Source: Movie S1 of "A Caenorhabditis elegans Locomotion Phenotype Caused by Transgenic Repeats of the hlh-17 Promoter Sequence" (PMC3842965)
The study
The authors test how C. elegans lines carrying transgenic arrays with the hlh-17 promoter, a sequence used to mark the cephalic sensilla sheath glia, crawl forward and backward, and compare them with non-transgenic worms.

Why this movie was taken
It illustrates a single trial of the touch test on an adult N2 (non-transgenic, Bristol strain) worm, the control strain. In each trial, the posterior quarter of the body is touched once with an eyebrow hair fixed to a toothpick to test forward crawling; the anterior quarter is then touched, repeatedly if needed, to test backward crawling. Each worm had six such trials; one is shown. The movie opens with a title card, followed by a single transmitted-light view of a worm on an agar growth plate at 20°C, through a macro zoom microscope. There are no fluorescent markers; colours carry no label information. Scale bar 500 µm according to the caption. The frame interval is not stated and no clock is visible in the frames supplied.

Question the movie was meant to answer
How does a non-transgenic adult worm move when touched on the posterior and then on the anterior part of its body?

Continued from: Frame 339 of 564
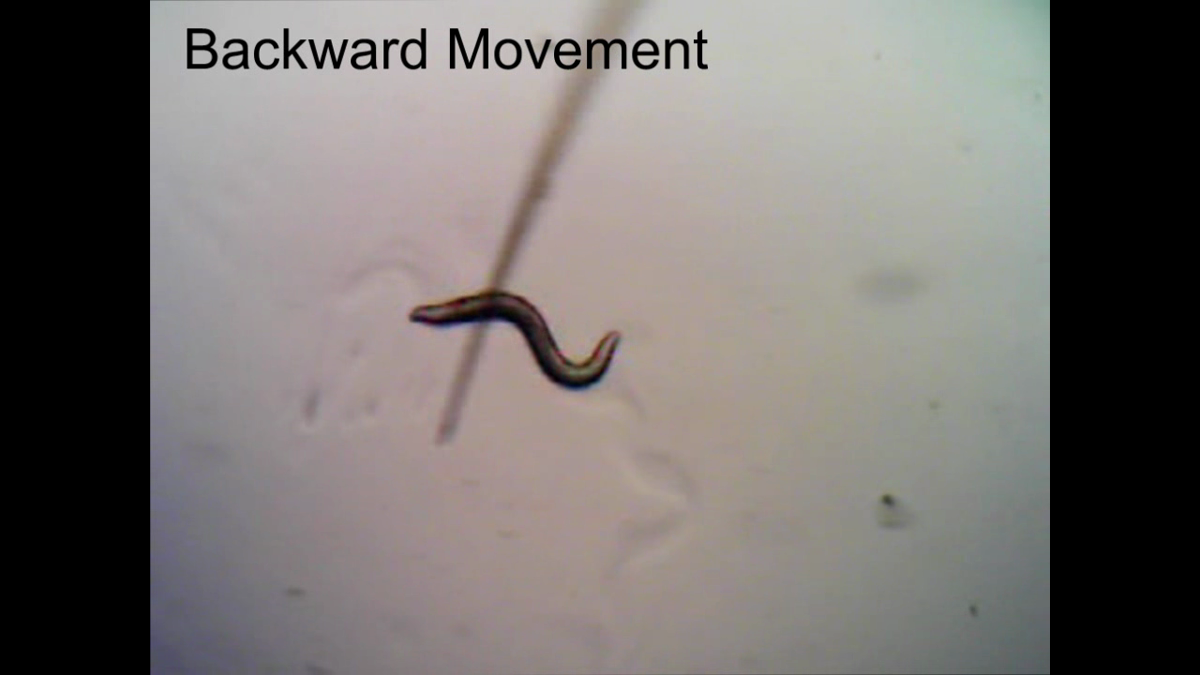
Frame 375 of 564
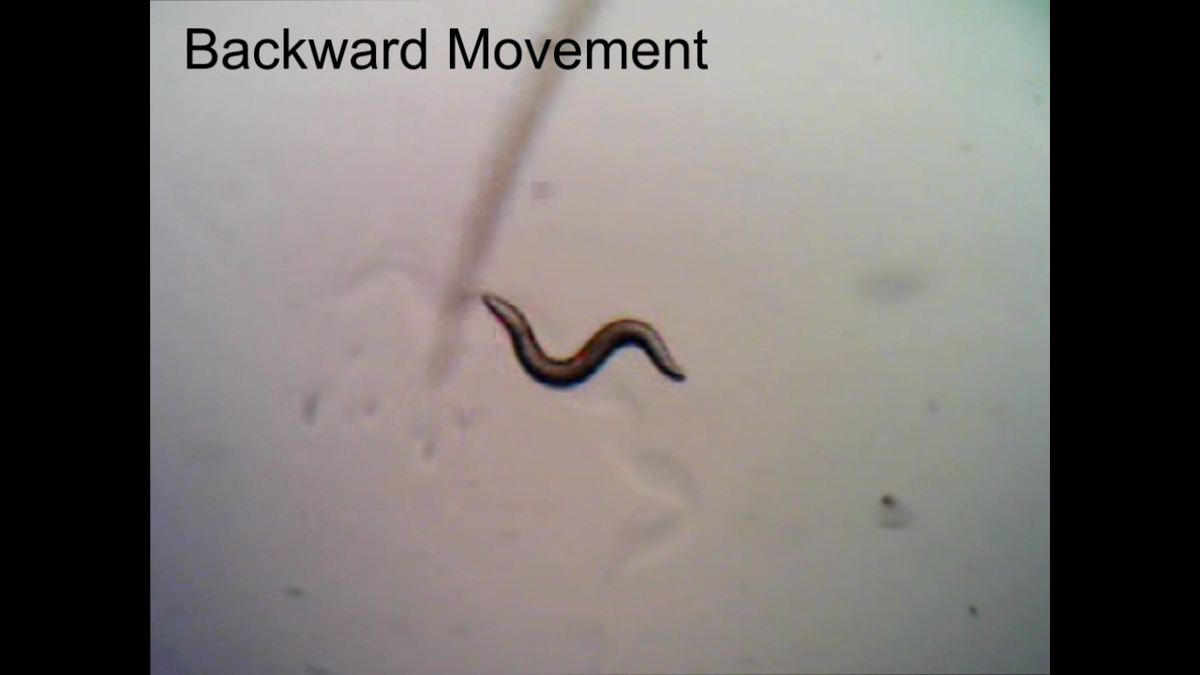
The reversal stalls, then starts again under renewed touch, so anterior input seems to re-engage the backward circuit only after several attempts. At first the tail barely moves while the head swings deeper into its bend, even though the hair comes into sharp focus across the front third of the body and then the neck. After it crosses the head, at about frame 353, the tail begins curling into a fresh bend and the head draws back. Head and tail end about 0.2 mm rearward. The early failures could reflect light contact, or a balance between AVA and AVB that the later touches tip.

The hind bend stays nearly fixed on the agar, slipping slightly headward, and ends in the front half of the body as the old front bend runs off the head. This clear tail-to-head wave argues against passive pushing, although the hair follows the neck for a time. Backing persists as the probe blurs, presumably through AVA and A-type motor neurons, but contacts recur every few frames, so lasting drive cannot be separated from repeated stimulation. Contact spans nose and neck, leaving ALM/AVM, FLP and ASH all possible contributors.

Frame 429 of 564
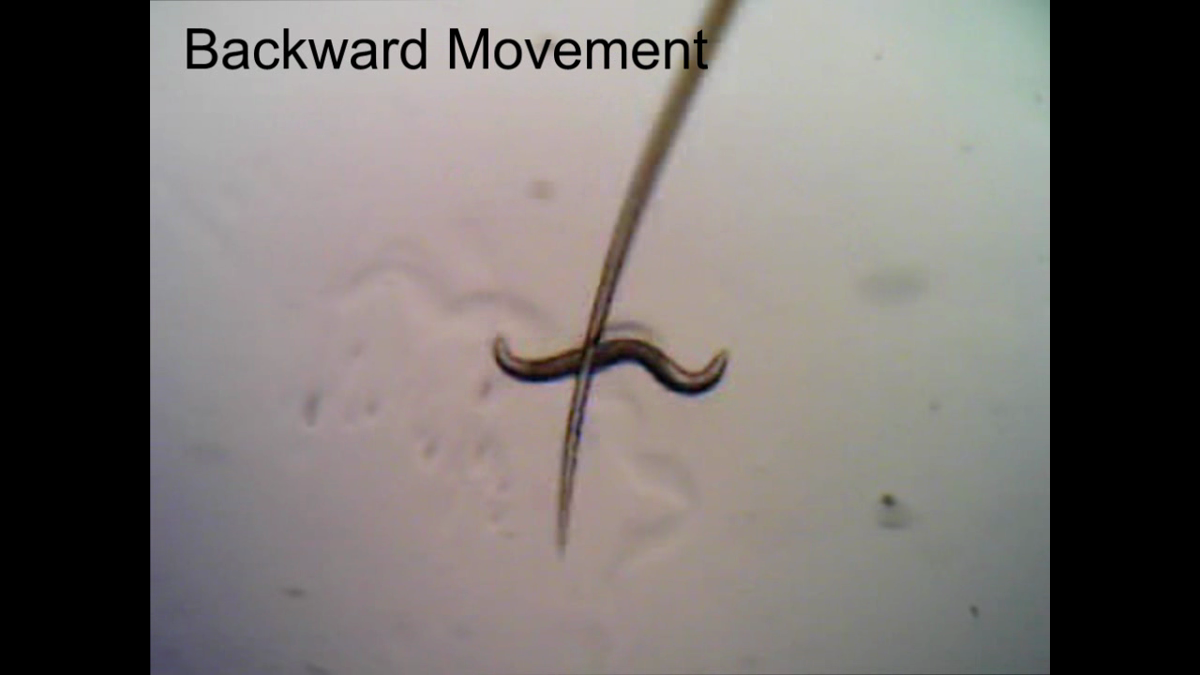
The worm backs up with the touch, then moves forward while still being touched, then backs again, so its direction is unsettled. While the sharply focused hair lies across the head, the tail curls into a new bend and the body slides back about 0.14 mm through the middle bend, which stays nearly fixed on the agar. Backing fades by about frame 400. As the hair again crosses the nose and neck in focus, the head straightens and extends forward and the tail uncurls and follows, for about 0.08 mm. Anterior touch is therefore not enough to hold the reversal here; probably AVB regains control, or these touches were too light to re-engage AVA.

Further contacts with the head are followed by a second reversal: from frame 418 to 428 the head draws back, the tail curls and the body slides back about 0.1 mm. Because this precedes any pressure on the midbody, and the bends shift headward along the body, it is probably active.

The hair then presses across the body just ahead of its middle, within ALM/AVM territory. It shoves the midbody sideways by about 50 µm and flattens its bend, leaving the old groove exposed beside it. That last change is passive.

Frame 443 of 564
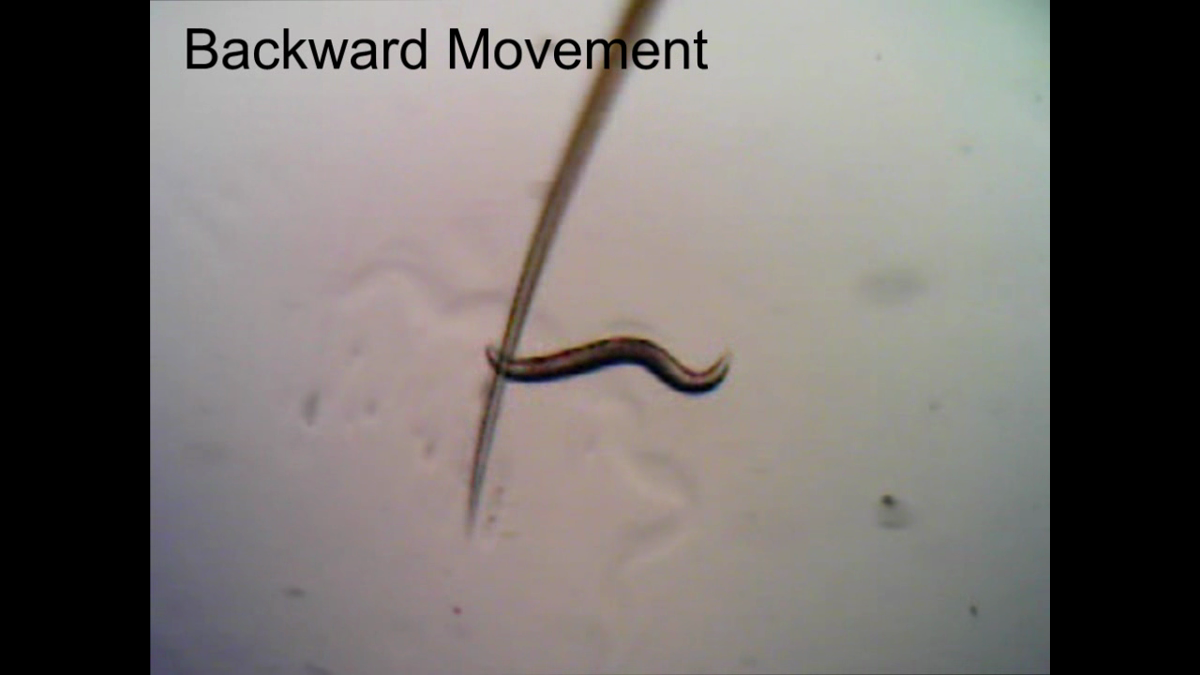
The worm nearly stands still despite repeated anterior contact, so the reversal that had just begun is cut short. Head and tail each shift by no more than about 0.03 mm against the agar speck, if anything slightly forward, whereas the earlier crawling pace would have given roughly 0.1 mm. Both bends keep nearly their places along the body, so no tail-to-head wave is running. After the hair lifts off the midbody, the flattened bend stays almost where it was pushed and does not return to its groove, as expected if the body-wall muscles are not driving a wave through it.

The hair then comes into focus across the neck, lifts, and lands again closer to the nose, still with no clear backing. Perhaps AVA and AVB drives are balanced, leaving the worm paused; the press on the midbody may itself have stopped it. Touch receptor responses can also weaken with repeated stimulation, as known from other work (PMC10617738), but the last contact has just begun, and light or missed touches would look the same. Pinning by the hair cannot be the whole explanation, since the worm stays still between contacts too.

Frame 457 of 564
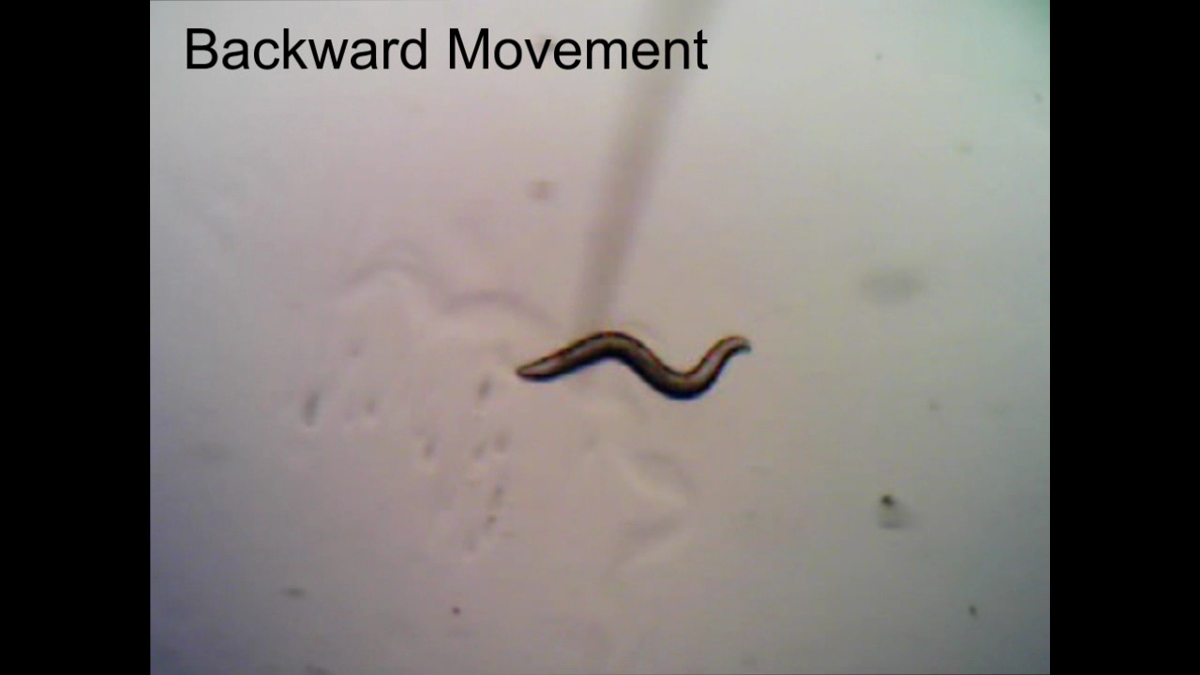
The worm now resumes backing after the stall, probably because the last nose touch tips the circuit back toward AVA and A-type motor neurons. It barely moves as the probe first lifts, then the hooked head straightens and draws back while the probe lies just ahead of it, so this withdrawal is not a push on the neck. The tail rises and begins a new opposite bend at its tip, and both body bends deepen and shift headward along the body, showing an active tail-to-head wave.

Head and tail end roughly 0.09 and 0.06 mm rearward; part of the difference may reflect changing posture. Both crests slip headward on the agar by nearly as much, so thrust is inefficient. Further probe passes at the nose may reinforce the drive, though contact is unclear.

This weakens the earlier suggestion of fading touch sensitivity: the worm still responds. Contact so near the nose still leaves ASH, FLP or OLQ as plausible as ALM/AVM.

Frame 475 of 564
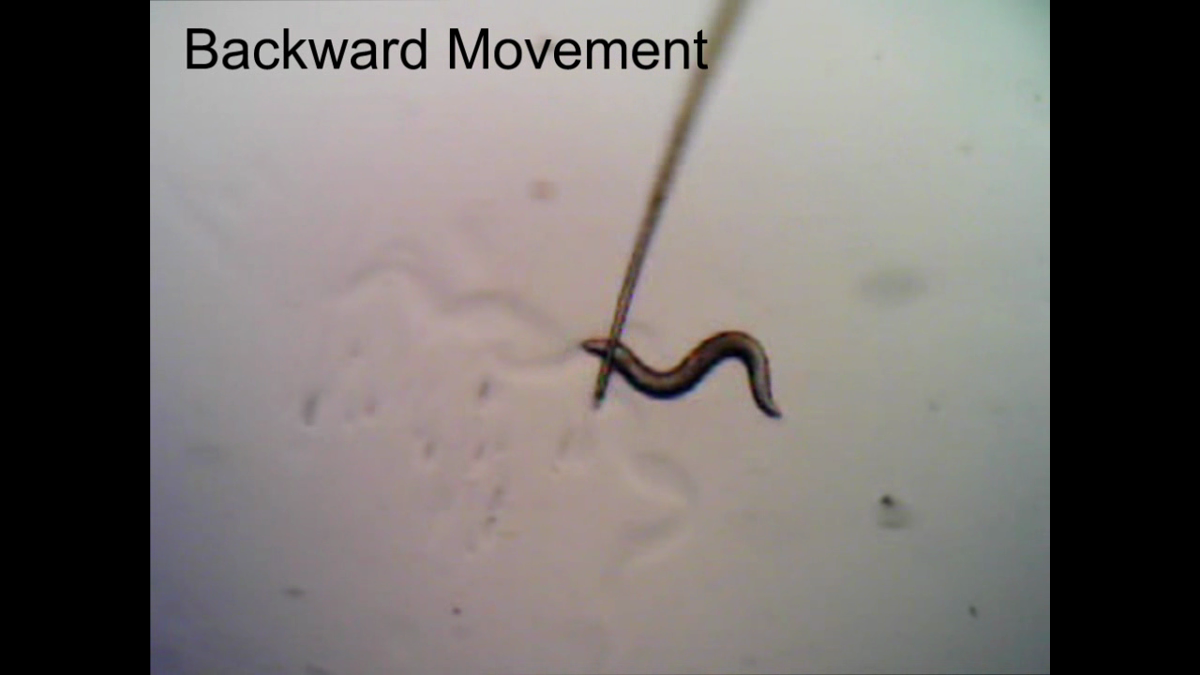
The worm now makes a strong reversal, drawing its head back about 0.18 mm and swinging its tail through roughly 0.2 mm, a pace per frame close to its forward crawl. Its head withdraws fastest as the hair reaches the nose and crosses the front bend, consistent with anterior touch strengthening drive through AVA and A-type motor neurons.

The tail meanwhile curls into a new opposite bend, which deepens as the body slides back through it. The head withdraws through the front bend, whose crest stays nearly fixed on the agar, leaving a fresh groove ahead of the nose. The middle crest slips about 0.05 mm headward, so grip is better than in the last stretch but still imperfect.

Between contacts the backing slows almost to a stop, then picks up as the hair descends again and crosses the head. The reversal here may therefore still depend on repeated stimulation, with each touch probably topping up AVA activity, although the gaps are too short to show how long drive would last alone.

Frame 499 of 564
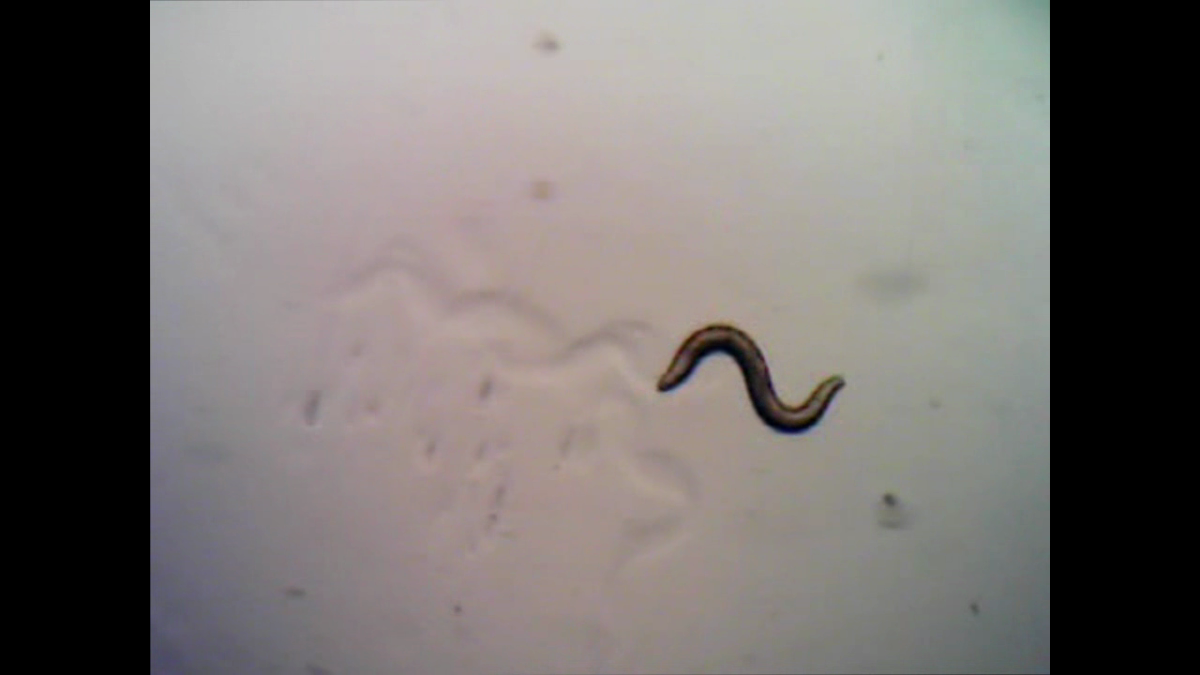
The worm now runs a sustained reversal on its own. After the probe lifts at the start, the head draws back about 0.24 mm and the tail about 0.2 mm, with little sign of slowing. This is the strongest evidence so far against passive pushing, and it shows that backward drive can outlast contact, probably through continued AVA activity feeding A-type motor neurons.

The tail's small hook deepens into a full bend while the old front bend runs off the head, so roughly half a cycle passes from tail to head. The middle crest slips only slightly headward on the agar and becomes the front bend, meaning most muscle work becomes backward travel. The head mostly follows the body's path, leaving its groove exposed, with no obvious side-to-side searching. In other work, tyramine from RIM suppresses such head movements during touch-evoked reversals; that may apply here, though fine movements would be hard to resolve.

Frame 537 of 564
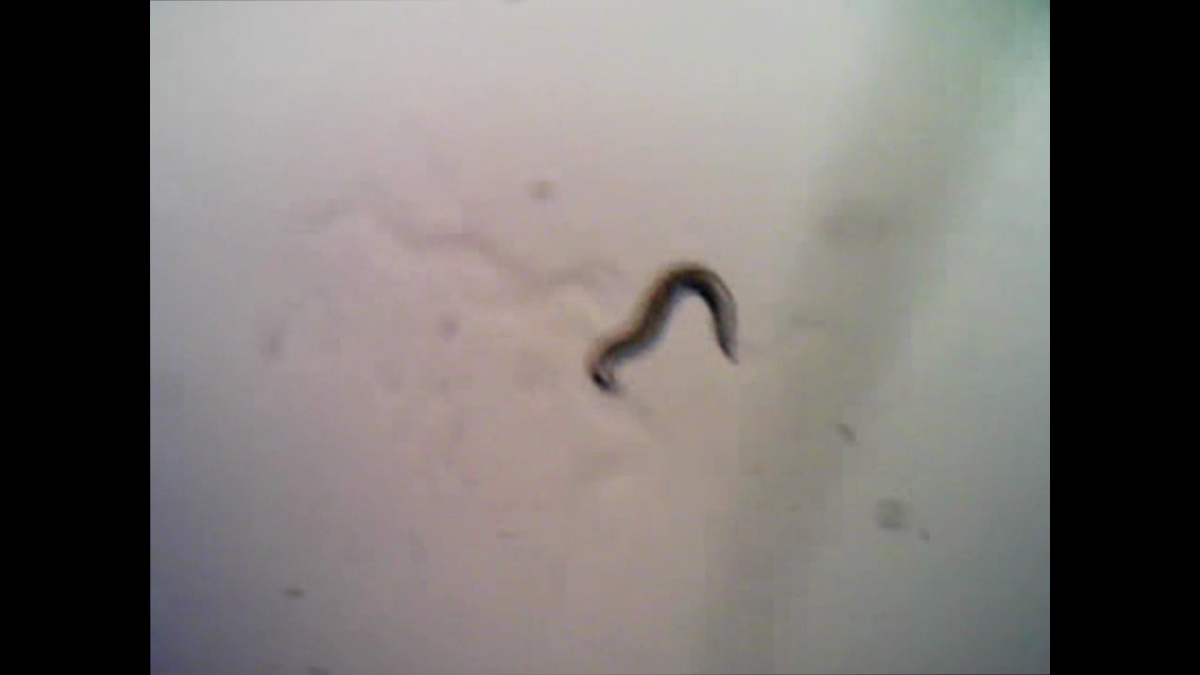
The worm breaks off its reversal and crawls forward within a few frames of a tail touch, the clearest posterior response so far. The test label has gone, so this touch falls outside the labelled backward test. Backing has already slowed, with the tail entering a new bend, when the sharply focused hair crosses the tail at about frames 509-513. The head stops withdrawing, and from about frame 516 head and tail advance about 0.25 mm.

The front bend stays almost fixed on the agar but ends farther back along the body, while the old hind bend runs off the tail, leaving its groove exposed. This head-to-tail wave continues after the hair lifts, so the worm is not simply being pushed. The pace, about 14 µm per frame, exceeds its unprovoked forward crawl of about 10, as expected if touch raises forward drive.

Probably PLM excites PVC and favours AVB and B-type motor neurons while inhibiting the backward command neurons. Firm touch could also recruit PVD, and a spontaneous end to the slowing reversal remains possible, though the timing favours touch. The head's final hook probably begins the next half-cycle; plate movement and defocus make the last displacement less certain.

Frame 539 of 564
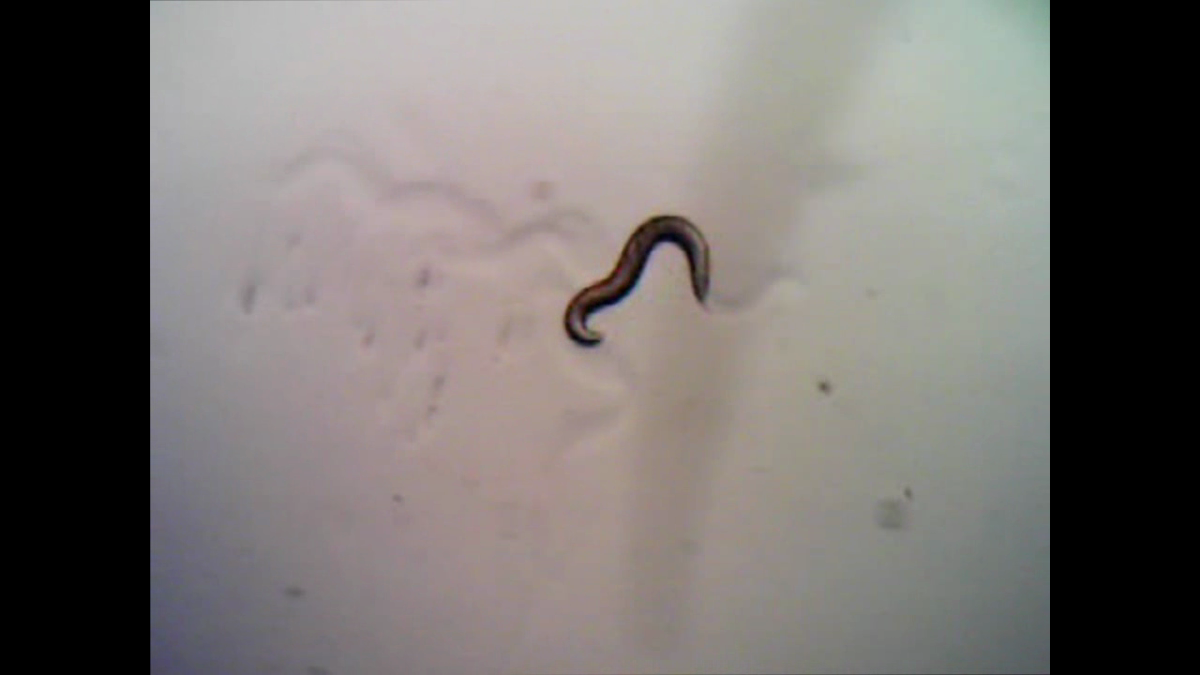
The worm keeps crawling forward after the tail touch, though little time has passed. Most of its apparent shift is plate movement: measured against the agar speck, the tail advances only about 0.04 mm and the crest of the large bend stays nearly in place, so the body is still sliding through that bend. Refocusing adds uncertainty to distances this small.

Sharper focus strengthens the previous note's reading. A continuous curved groove runs back from the tail tip, the path the body has just left, and the head is clearly hooked, with its tip turned back alongside the neck. This supports the idea that a new bend is forming at the front, probably through SMD and RMD contracting head and neck muscle on one side, while AVB and B-type motor neurons keep the body wave running rearward.

The probe is blurred and apparently above the agar, so the movement needs no continuing contact. Whether PLM input is still boosting the drive cannot be told.

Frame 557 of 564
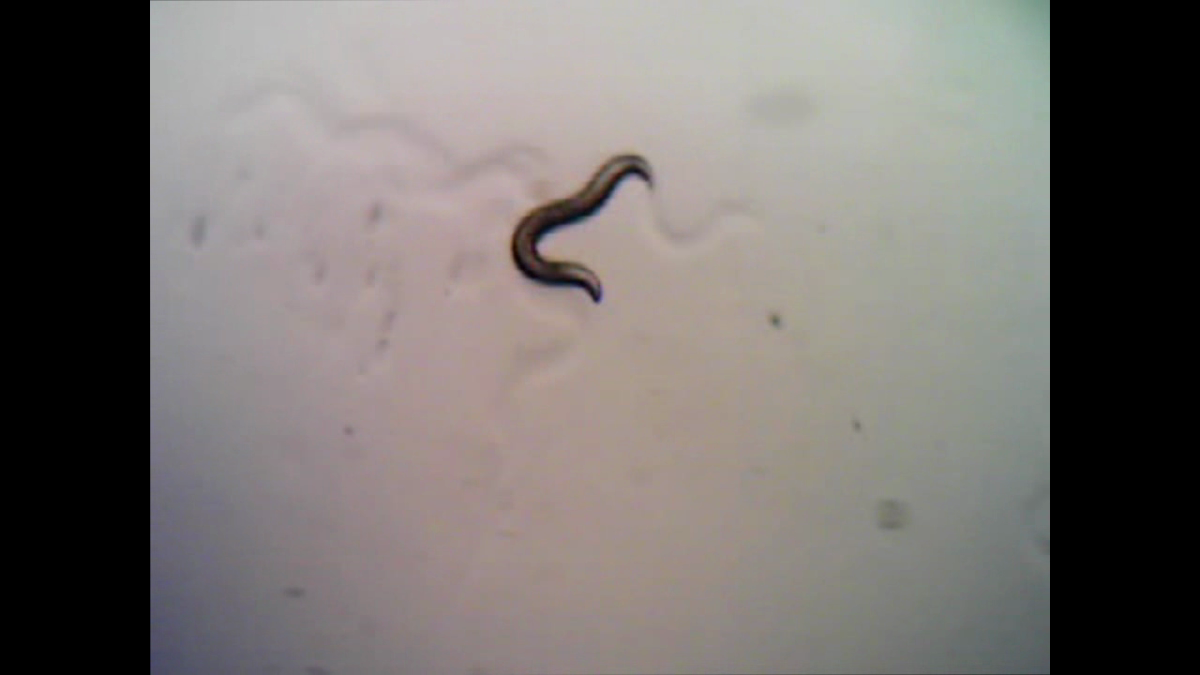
The worm sustains its forward crawl after the tail touch, which supports the reading that the circuit has switched out of reversal rather than given a brief twitch. Measured against the agar speck, head and tail advance about 0.15 and 0.13 mm at a fairly steady pace, and most of this comes after the probe has lifted out of view.

The head hook lengthens into a deep front bend, then the tip turns the opposite way, so the next half-cycle has begun, as suggested earlier. Both crests stay nearly fixed on the agar while the body slides through them, with little slip; the rear bend is now almost at the tail, which leaves a wavy groove. B-type motor neurons are probably carrying this head-to-tail wave under AVB drive, perhaps with stretch coupling but no further PLM input needed.

The deep front bend may redirect the worm after its reversal, but it opens out rather than closing into an omega turn.

